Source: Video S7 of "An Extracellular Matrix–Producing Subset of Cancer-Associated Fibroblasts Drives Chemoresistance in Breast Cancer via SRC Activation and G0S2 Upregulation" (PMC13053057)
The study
The authors culture human triple-negative breast cancer cell lines in 3D collagen gels inside microfluidic "tumor-on-chip" devices, with or without primary patient-derived fibroblasts and with or without doxorubicin or paclitaxel, and film cancer cell survival and death.

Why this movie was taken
It is the untreated, cancer-cell-only condition for the second cell line, MDA-MB-436; companion movies add fibroblasts or a drug. Cells sit in type I rat tail collagen (2.3 mg/mL). Grey is transmitted light. Red is CellTrace Yellow, a live dye loaded into the cancer cells before seeding. Green is CellEvent Caspase-3/7, a reagent in the medium that reports apoptosis. Single panel, widefield microscope, 5× objective. The printed clock runs from 0 h (start of acquisition) to 72 h; with 73 frames this is about one frame per hour, although the methods state acquisition every 30 min. Scale bar 100 µm.

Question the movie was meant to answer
How do MDA-MB-436 cells alone, without drug, look and behave in the gel over 72 h, and how much caspase-3/7 signal appears, and when?

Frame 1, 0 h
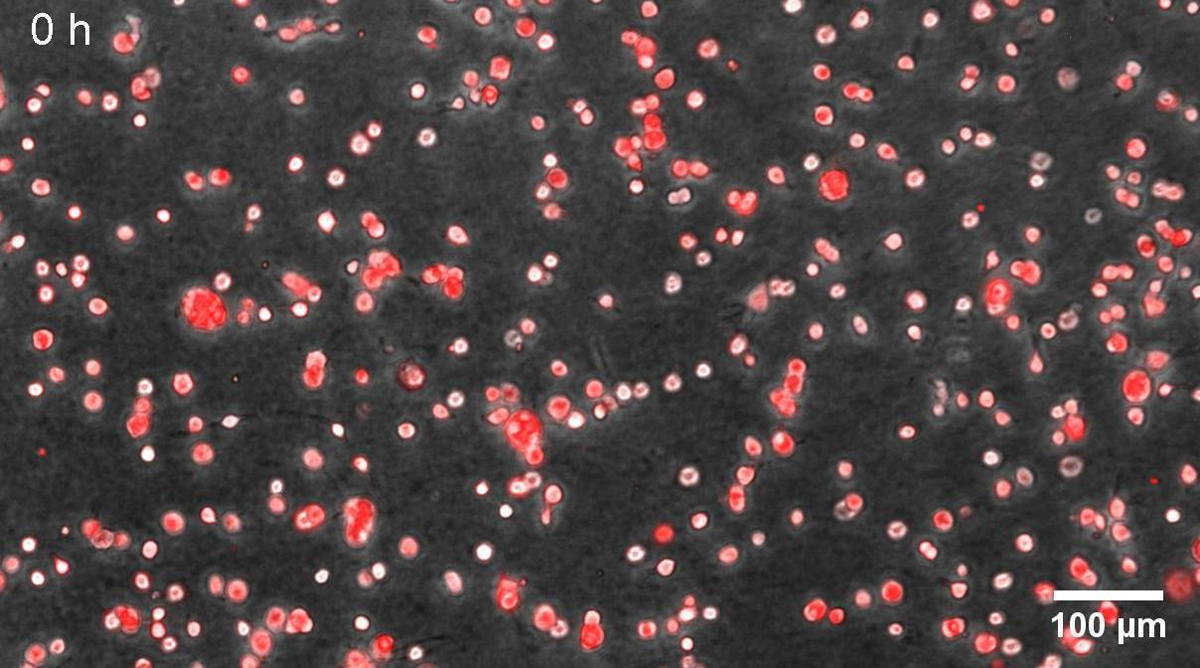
MDA-MB-436 cells, a BRCA1-mutant, mesenchymal-type triple-negative line, are here suspended in type I collagen without fibroblasts or drug, so the movie measures what they do by themselves. In such gels, cells normally engage fibres through integrins, extend actin-driven protrusions and pull on the matrix to spread or migrate. CellTrace Yellow binds covalently to cell proteins, marking the cancer cells and diluting as they divide. CellEvent becomes fluorescent once executioner caspases cut its DEVD peptide and free its dye to bind DNA, so it reports commitment to apoptosis but not caspase-independent death.

At 0 h nearly all cells are rounded, about 12–18 µm across, scattered singly or in small groups. Only a few have tapered ends, so most have probably not yet gained traction on the collagen after detachment and seeding. A few brightly labelled bodies reach about 40 µm; they could be giant polyploid cells or compact aggregates. CellTrace varies widely between cells, probably from uneven loading, cell size and depth. Some pale, granular, weakly labelled cells may be damaged, already dead or out of focus. I see no clear caspase-3/7 signal, so apoptosis starts from a baseline near zero, although the reagent may still be equilibrating.

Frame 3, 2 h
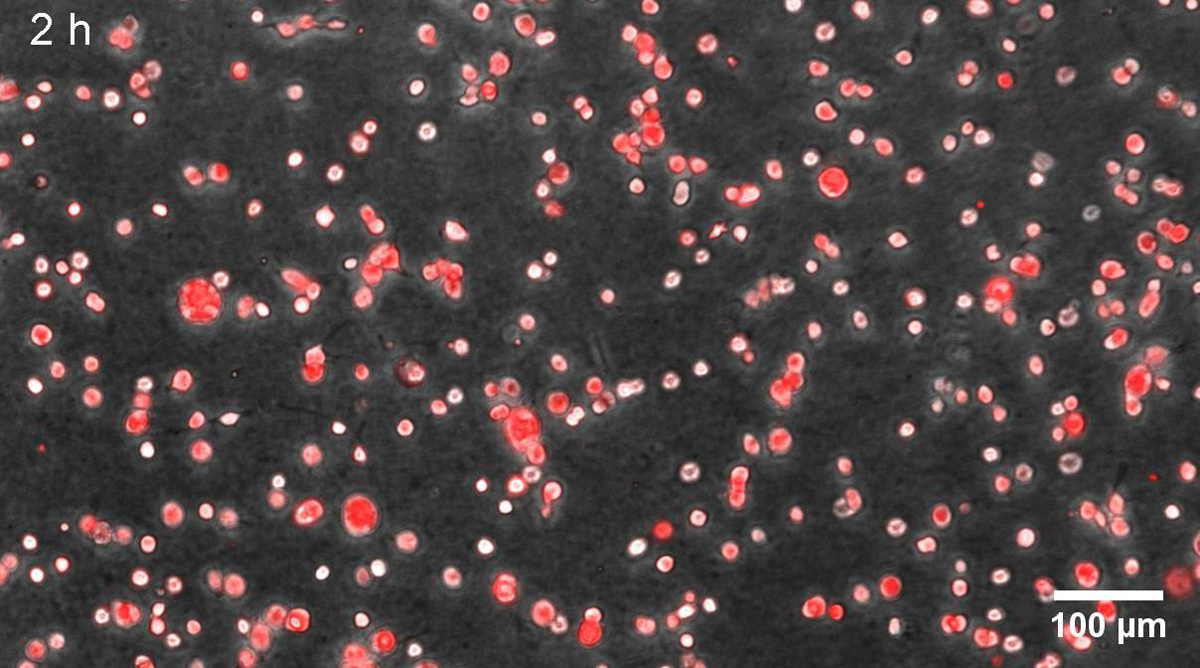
Over these two hours most MDA-MB-436 cells stay rounded and in place. Adhesion to the collagen is probably still being built, with too little traction yet for wholesale spreading. A minority are further along: a few small cells keep or gain pointed ends or fine processes, consistent with first protrusions gripping fibres.

One tapered, weakly labelled mid-field cell goes the other way: it draws in its processes, is round at 1 h, and by 2 h has become two similar lobes. Rounding followed by splitting within an hour fits mitosis with cleavage, so at least one cell has probably kept cycling after seeding; blebbing is the weaker alternative.

The largest bodies also change. One that was elongated and lobed rounds up within the first hour and is a smooth sphere by 2 h, and two others also smooth their outlines. Such a quick change to one continuous contour favours single giant cells over aggregates, at least for these. Cortical actomyosin tension could cause it, as could osmotic swelling or mitotic rounding, though no giant divides. Pale inclusions in one could be vacuoles or engulfed cells.

No caspase-3/7 signal appears, so detectable apoptosis remains near zero.

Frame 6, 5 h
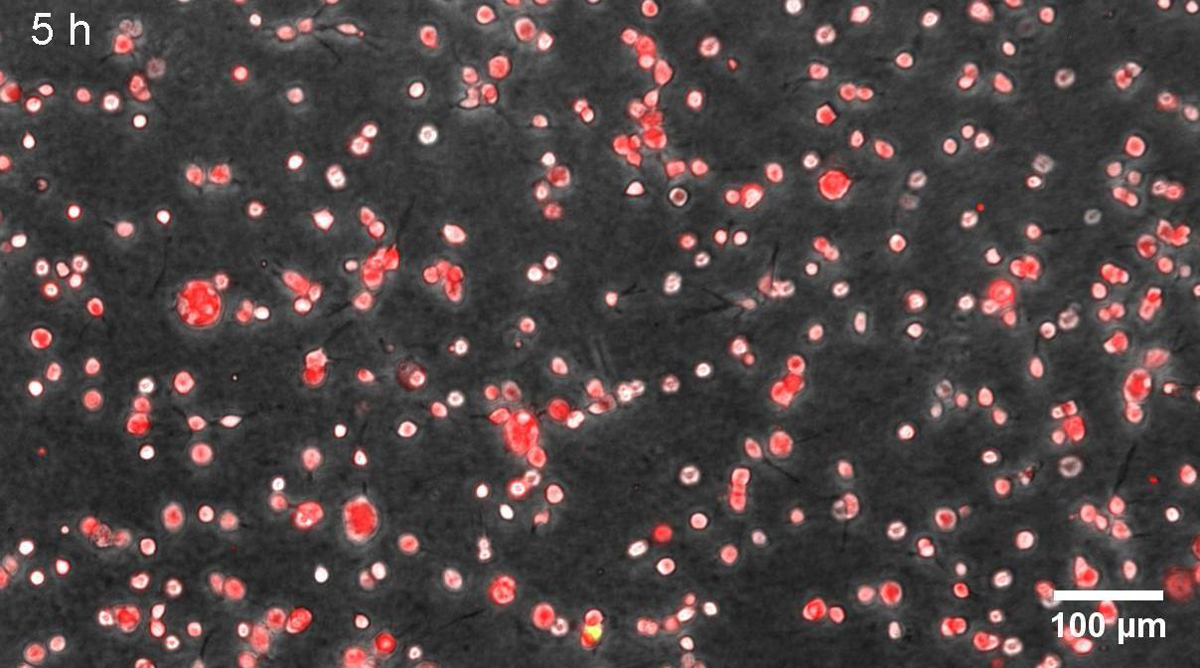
The MDA-MB-436 cells are now engaging the collagen: thin, dark, mostly straight processes extend from many more cells, some reaching about 50 µm, while most bodies stay round and in place. Process outgrowth therefore precedes whole-cell spreading. The lines are probably actin- or microtubule-supported protrusions following fibres, although collagen bundled by cell traction could look similar. One small round cell becomes irregular at 4 h and two-lobed at 5 h, with fine processes attached; it could be squeezing through a pore, blebbing or dividing.

The two lobes formed at mid-field by 2 h separate at 3 h, and one, carrying about half of the parent's CellTrace, sends out long branched processes by 4 h. Equal sharing of a protein-bound dye and quick respreading fit two daughters of a completed division.

The giant cells lose their smooth outlines. One points to one side at 3 h, turns angular at 4 h and has a process on its opposite side by 5 h, so its rounding was transient and it is probing the matrix.

The first clear caspase-3/7 signal appears between 4 and 5 h within one strongly CellTrace-labelled group of two or more bodies: probably a single spontaneous apoptosis, with detectable death still rare.

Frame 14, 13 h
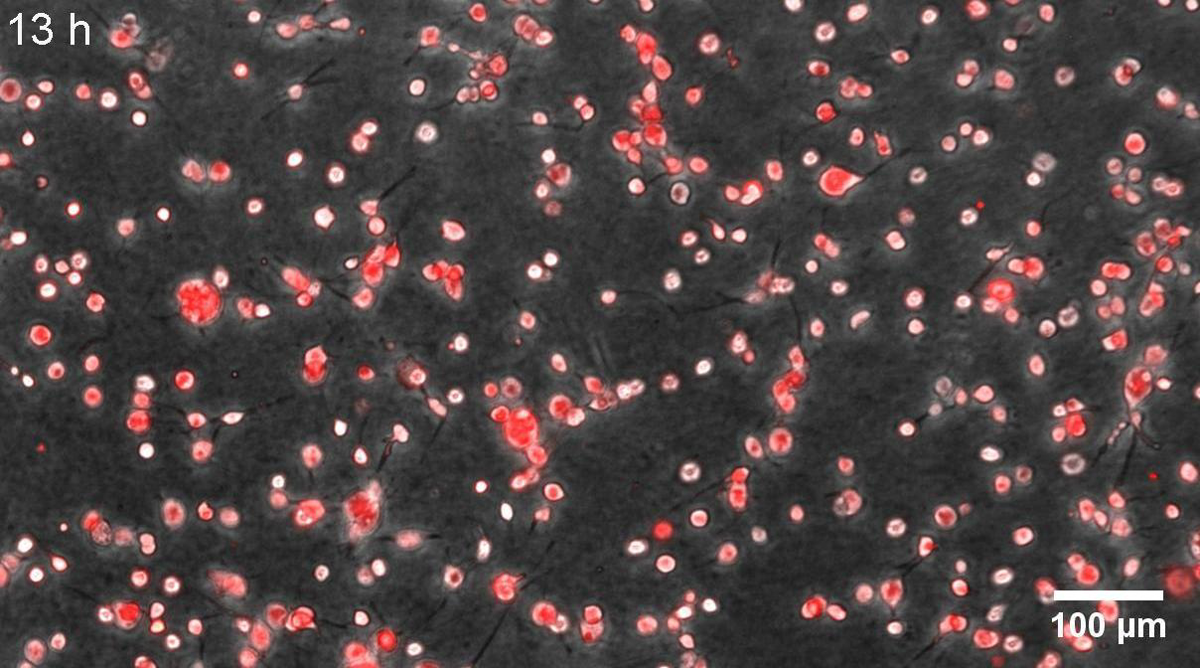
A growing minority of MDA-MB-436 cells now turn grip into shape change, while most stay round and nearly stationary. One small round cell becomes notched by 10 h, then has a stout process of about 40 µm by 12 h; a neighbour elongates into a spindle by 8 h. The abruptness after hours of rounding suggests that cells polarise individually once adhesion and protrusion overcome cortical tension, perhaps helped by local collagen architecture.

The giant cells respond too. One goes from smooth oval at 6 h to angular by 8 h, and by 13 h has a paler, weakly labelled margin with several processes, probably thin spread cytoplasm around a thick centre. Another becomes teardrop-shaped by 13 h; a third stays mostly round.

The caspase-3/7 signal of 5 h is gone by 6 h. Its group loses about a third of its CellTrace around then but keeps remodelling, so perhaps one member died and leaked its contents, or a reporter-positive fragment passed through. A steadier candidate appears near the lower edge: the lower cell of a pair turns compact and refractile at 9–10 h, loses about 30% of its CellTrace, and carries a weak caspase-3/7 signal from about 11 h that is still there at 13 h.

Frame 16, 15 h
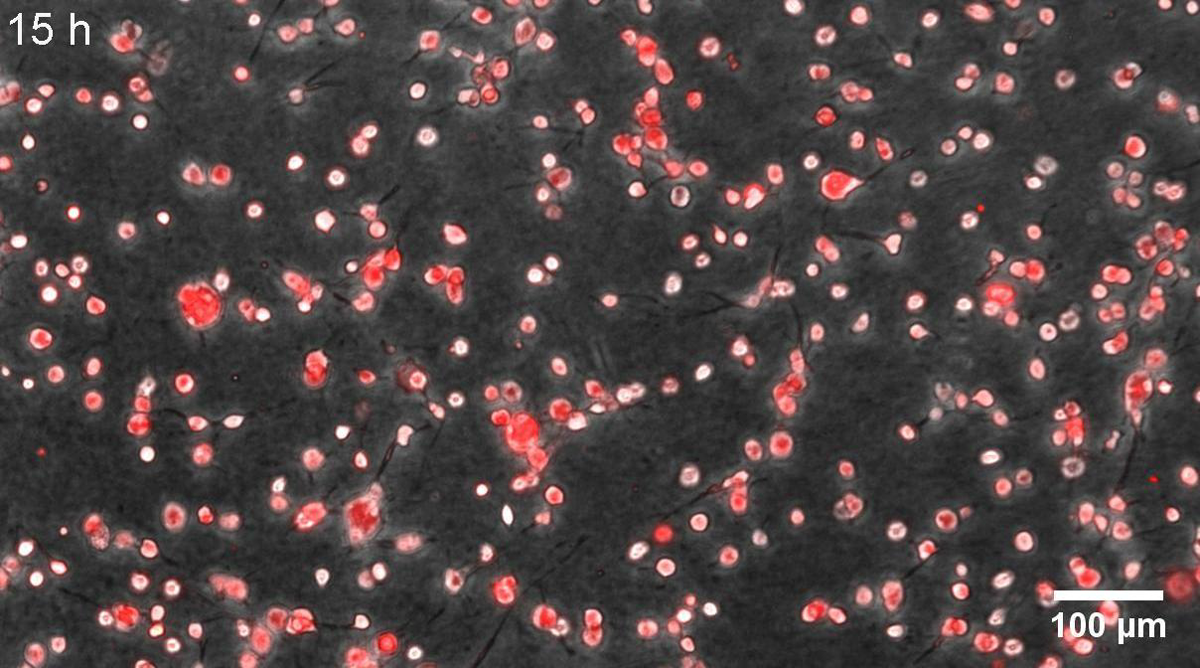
The MDA-MB-436 cells are polarising one at a time, and some shape changes reverse, which fits protrusions that test the collagen and are either stabilised or withdrawn. A previously rounded cell becomes pear-shaped and, by 15 h, draws out toward a long process; a few other small cells become pointed. Meanwhile, a crescent-shaped cell rounds up again and an elongated one shortens, so elongation does not yet commit a cell to sustained migration.

The notched cell keeps its stout process and gains a thinner one on its opposite side by 15 h, though its body barely moves. The spread giant cell pushes out a blunt lobe toward that stout process at 14 h, which narrows into a tip by 15 h. Both cells are probably following the same collagen tract, perhaps one aligned by their own pulling; direct contact cannot be confirmed.

The weak caspase-3/7 signal in the compact cell near the lower edge persists through 15 h. Such persistence fits cleaved reporter held on DNA in a dying cell, while the protrusive cells around it show none.

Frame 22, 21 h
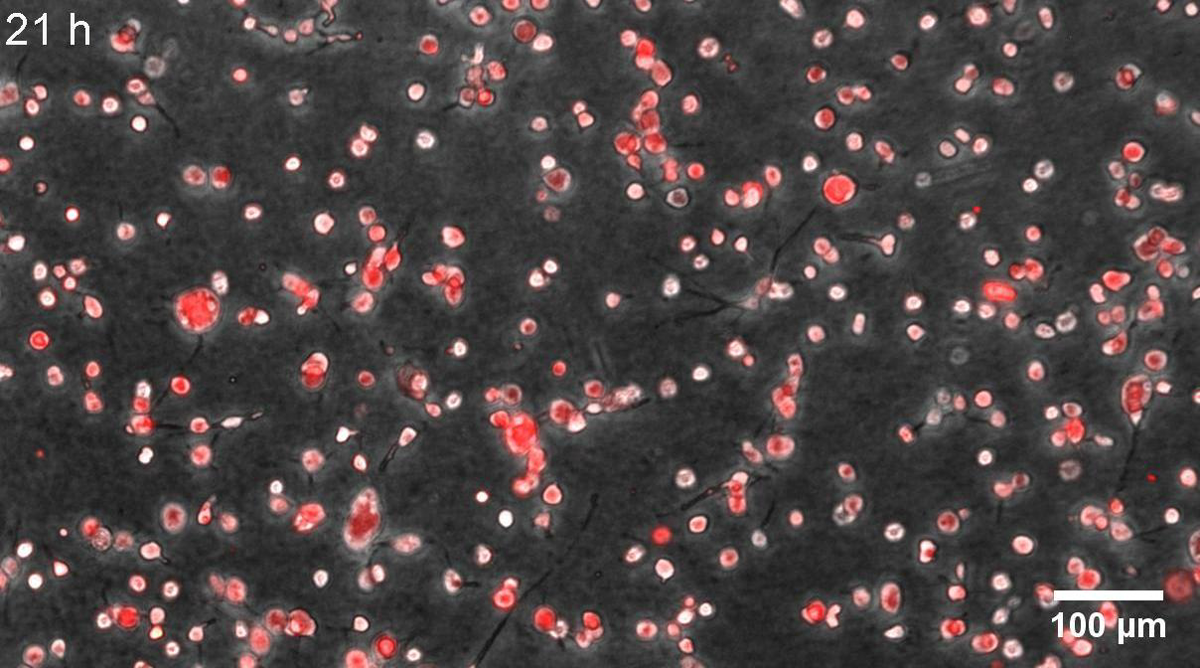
The MDA-MB-436 cells keep extending and withdrawing until 20 h, then many retract together within the hour. The spread giant cell holds its lobe toward the notched cell until 20 h, then becomes a smooth oval; the teardrop-shaped one becomes a sphere, and a third smooths its outline. The notched cell loses its far process, and dark, process-like lines across the field shrink by about 9%. Loss of adhesion with cortical actomyosin contraction would explain this.

Cells scattered across the gel retract at once, which points to a shared trigger. CellTrace brightness drops by about 22% in the same hour, inert specks included, so that drop is optical rather than biological; it suggests an interruption to the sample or microscope, perhaps with a temperature or medium change. Processes lost by individual bodies are too distinct for dimming alone.

One small spindle cell rounds up by 18 h, is drawn out again by 19 h, and has a long process by 20 h that is much shorter at 21 h. Cells near the top edge form an elongated, process-bearing chain, so retraction is not universal.

The only caspase-3/7 signal is the weak one still present in the compact cell near the lower edge. The retracting cells show none, so their rounding is not detectable apoptosis.

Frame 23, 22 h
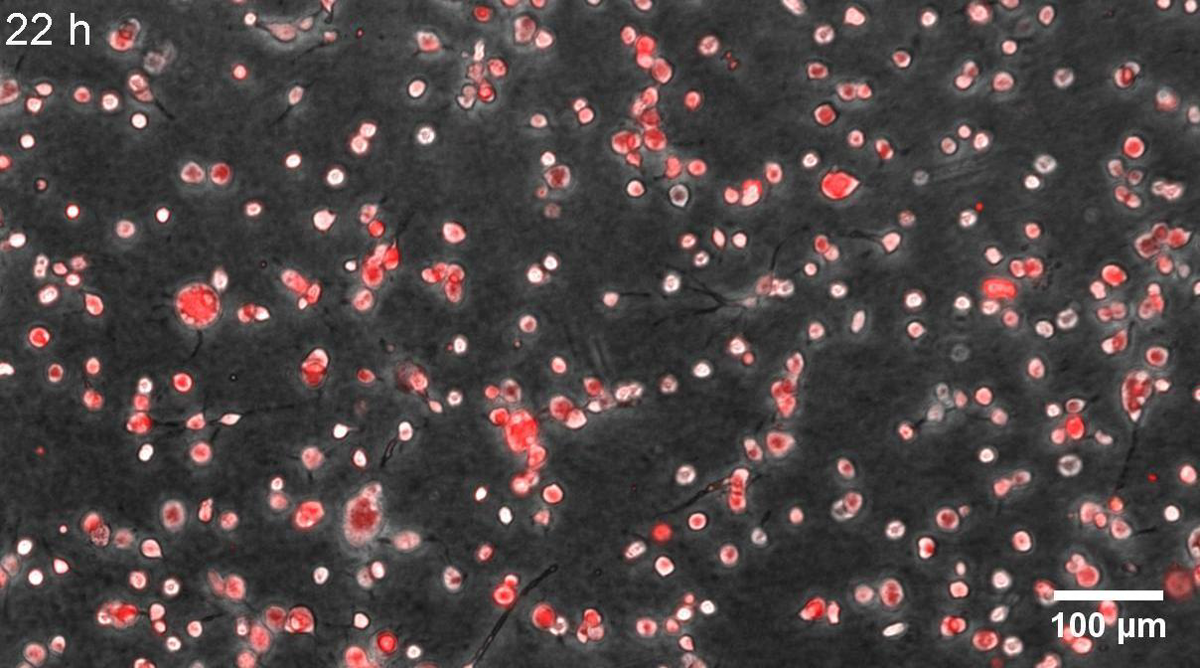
The giant MDA-MB-436 cells partly recover polarity within an hour, so their rounding at 21 h was a retraction and not a step toward death. The sphere at upper right becomes a teardrop again, though the dark process running from it toward the branched processes below no longer reaches it. The spread giant cell regains a narrow lobe facing the notched cell and widens its pale, granular margin, probably as cytoplasm respreads on collagen. Fast recovery fits adhesions that were only partly lost.

The culture as a whole has not recovered: dark, process-like lines shrink slightly further, to about 13% below 20 h. The notched cell rounds its body but keeps its stout process, and a cell below it loses its side process. Against that trend, a round cell near the upper left becomes a spindle and another at mid-field gains a long, straight process. A shared disturbance with different rates of recovery explains this mixture better than wholly independent cycles.

The weak caspase-3/7 signal in the compact cell near the lower edge disappears between 21 and 22 h, although its labelled body remains. The reporter has probably been lost as the dying cell became leaky.

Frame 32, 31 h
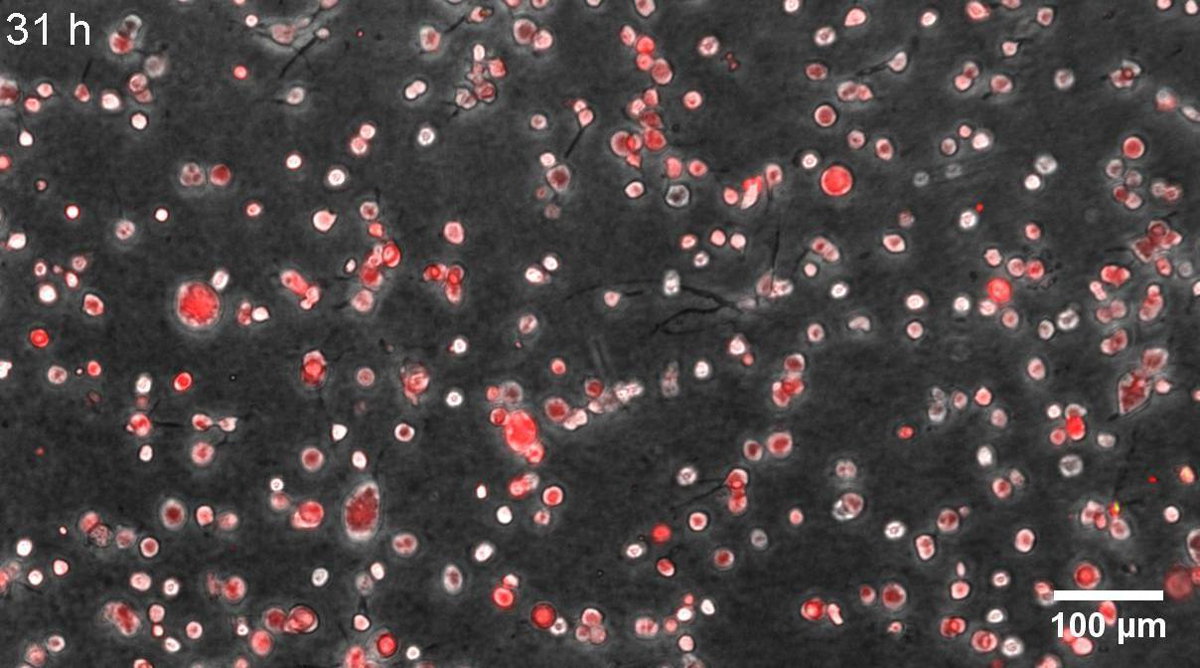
The MDA-MB-436 culture keeps retracting until 24 h, then slowly rebuilds its protrusions. Dark, process-like lines fall to about 30% below their 20 h extent by 24 h, when the notched cell has lost its processes, and recover to roughly 83% of it by 31 h. A retraction that develops over hours and then reverses fits a sublethal disturbance to adhesion.

The giants follow suit. The spread giant loses its thin margin and becomes a smooth, elongated body; the teardrop is rounded again by 24 h; the one at the right margin rounds by 24 h, then becomes broad and angular.

Two cells become persistently caspase-3/7-positive. From 23 h one of about 13 µm beside the lower-right cluster lights up, then shrinks around a bright focus still present at 31 h. From 27 to 31 h a second cell at the right margin carries a steady signal. Such persistence fits cleaved reporter held on DNA, so both are probably real apoptoses.

Two other changes may be injury without detectable caspase activity: one small cell compacts into a dense, strongly labelled sphere by 24 h, and another turns granular at 31 h. Most other cells stay round and in place.

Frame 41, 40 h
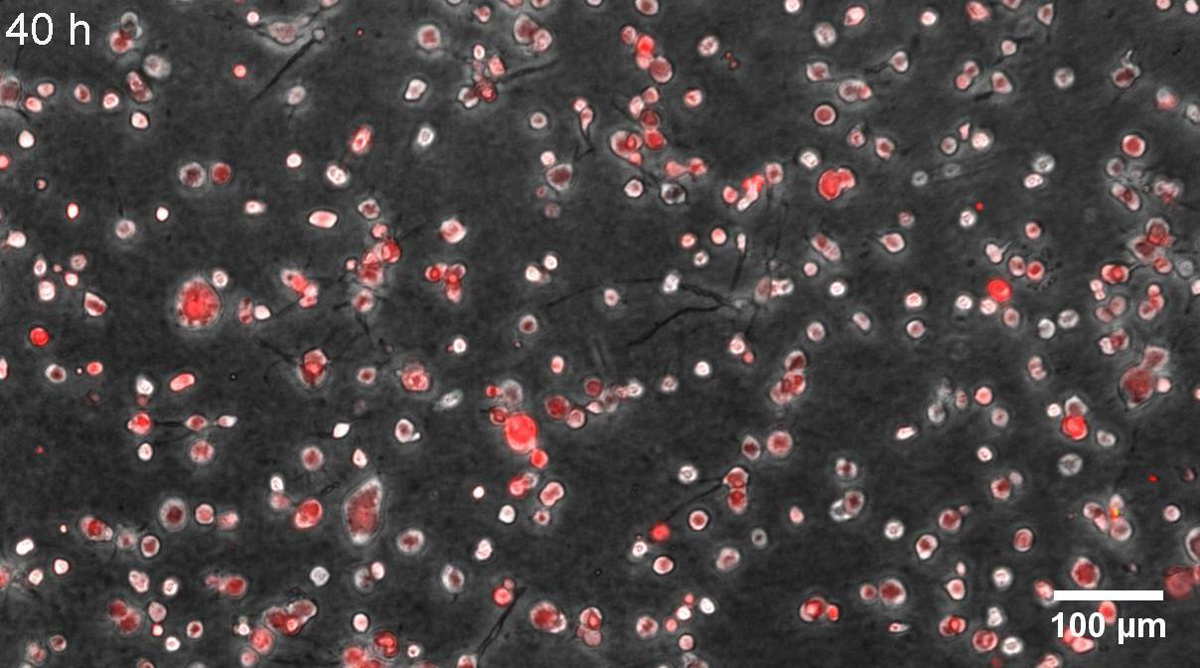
The MDA-MB-436 cells are investing more in protrusions than in travel, and by 39–40 h their process-like lines again cover as much of the field as before the 21 h retraction. A CellTrace-labelled cell above the elongated giant cell sends out several long, branching processes by 36 h, and many remain at 40 h although its body stays put. Long processes also thicken or lengthen near the top left and appear near the lower edge. This probably reflects processes anchoring on collagen without enough coordinated pull to move the body; traction-bundled fibres could contribute.

The giant cells cycle independently. One sphere becomes pointed by 34 h and two-lobed by 38–40 h, while the bright, irregular giant smooths into a rounder body. The elongated giant narrows to a tip, then turns broad and blunt. One small cell is two-lobed from 32 to 38 h but round again at 40 h, so such shapes need not mean division.

The right-margin cell loses its caspase-3/7 signal and about half of its CellTrace between 31 and 32 h, as expected if its membrane ruptures. Brief, weak signals mark two other labelled cells at 32 h and a third near the lower edge at 39 h; one of the first two and the third lose about half their CellTrace. The signal beside the lower-right cluster persists, so apoptosis stays scattered and rare.

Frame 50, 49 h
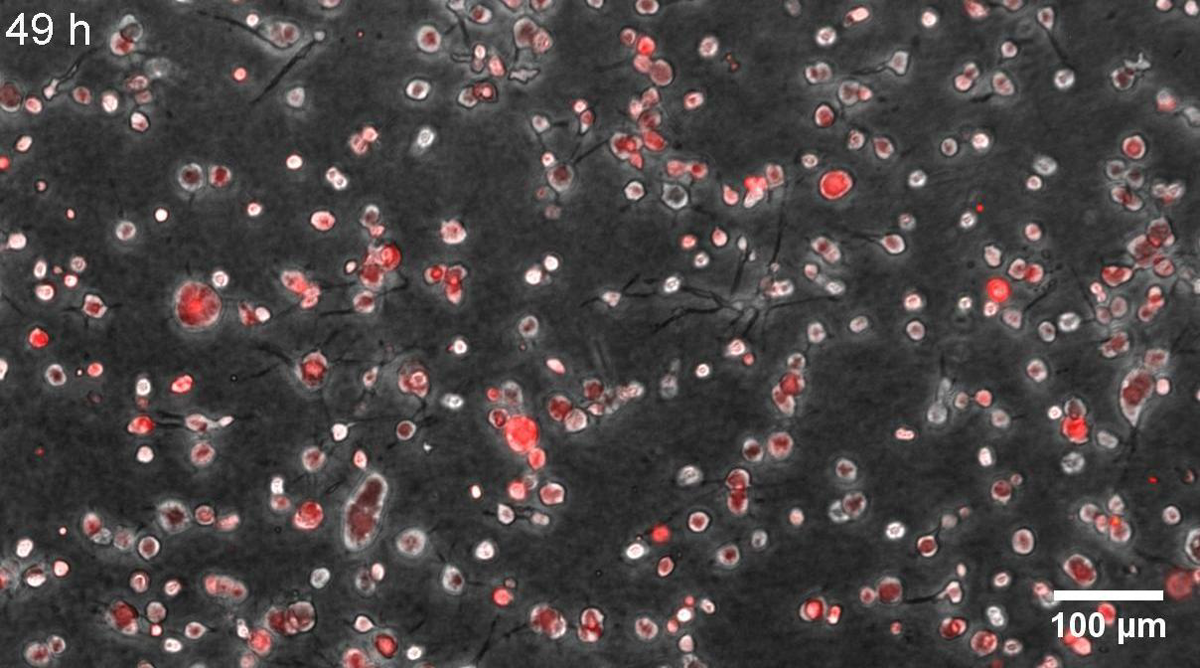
The MDA-MB-436 cells are still spreading by extending processes, which cover about 20% more of the field than at 40 h, while most bodies stay round and in place. Near the lower edge, one cell turns from round to pear-shaped by 43 h and trails a long process by 49 h; others grow processes near the upper edge. The branched array at mid-field swaps its thick main process for several thinner ones, and one near the lower edge mostly disappears, so even long-lived processes are remodelled.

The giant cells still cycle independently. The right-margin one becomes a spindle by 48–49 h, drawn out toward a process; the elongated one lengthens and bends around 44–46 h, then straightens; the bright one rounds from a two-lobed shape. Uneven adhesion and cortical tension probably drive this.

One pale, granular cell extends a process by 46–49 h, so pallor alone does not mean death. A round labelled cell in the lower right does look dead: between 46 and 47 h it loses nearly 80% of its CellTrace and collapses to a smaller, pale remnant, as if its membrane had ruptured. No caspase-3/7 signal precedes this, so the death was caspase-independent or its caspase phase fell between frames.

The caspase-3/7 signal beside the lower-right cluster persists but weakens as its labelled body moves against a neighbouring cell, fitting slow reporter loss from a remnant; no convincing new one appears.

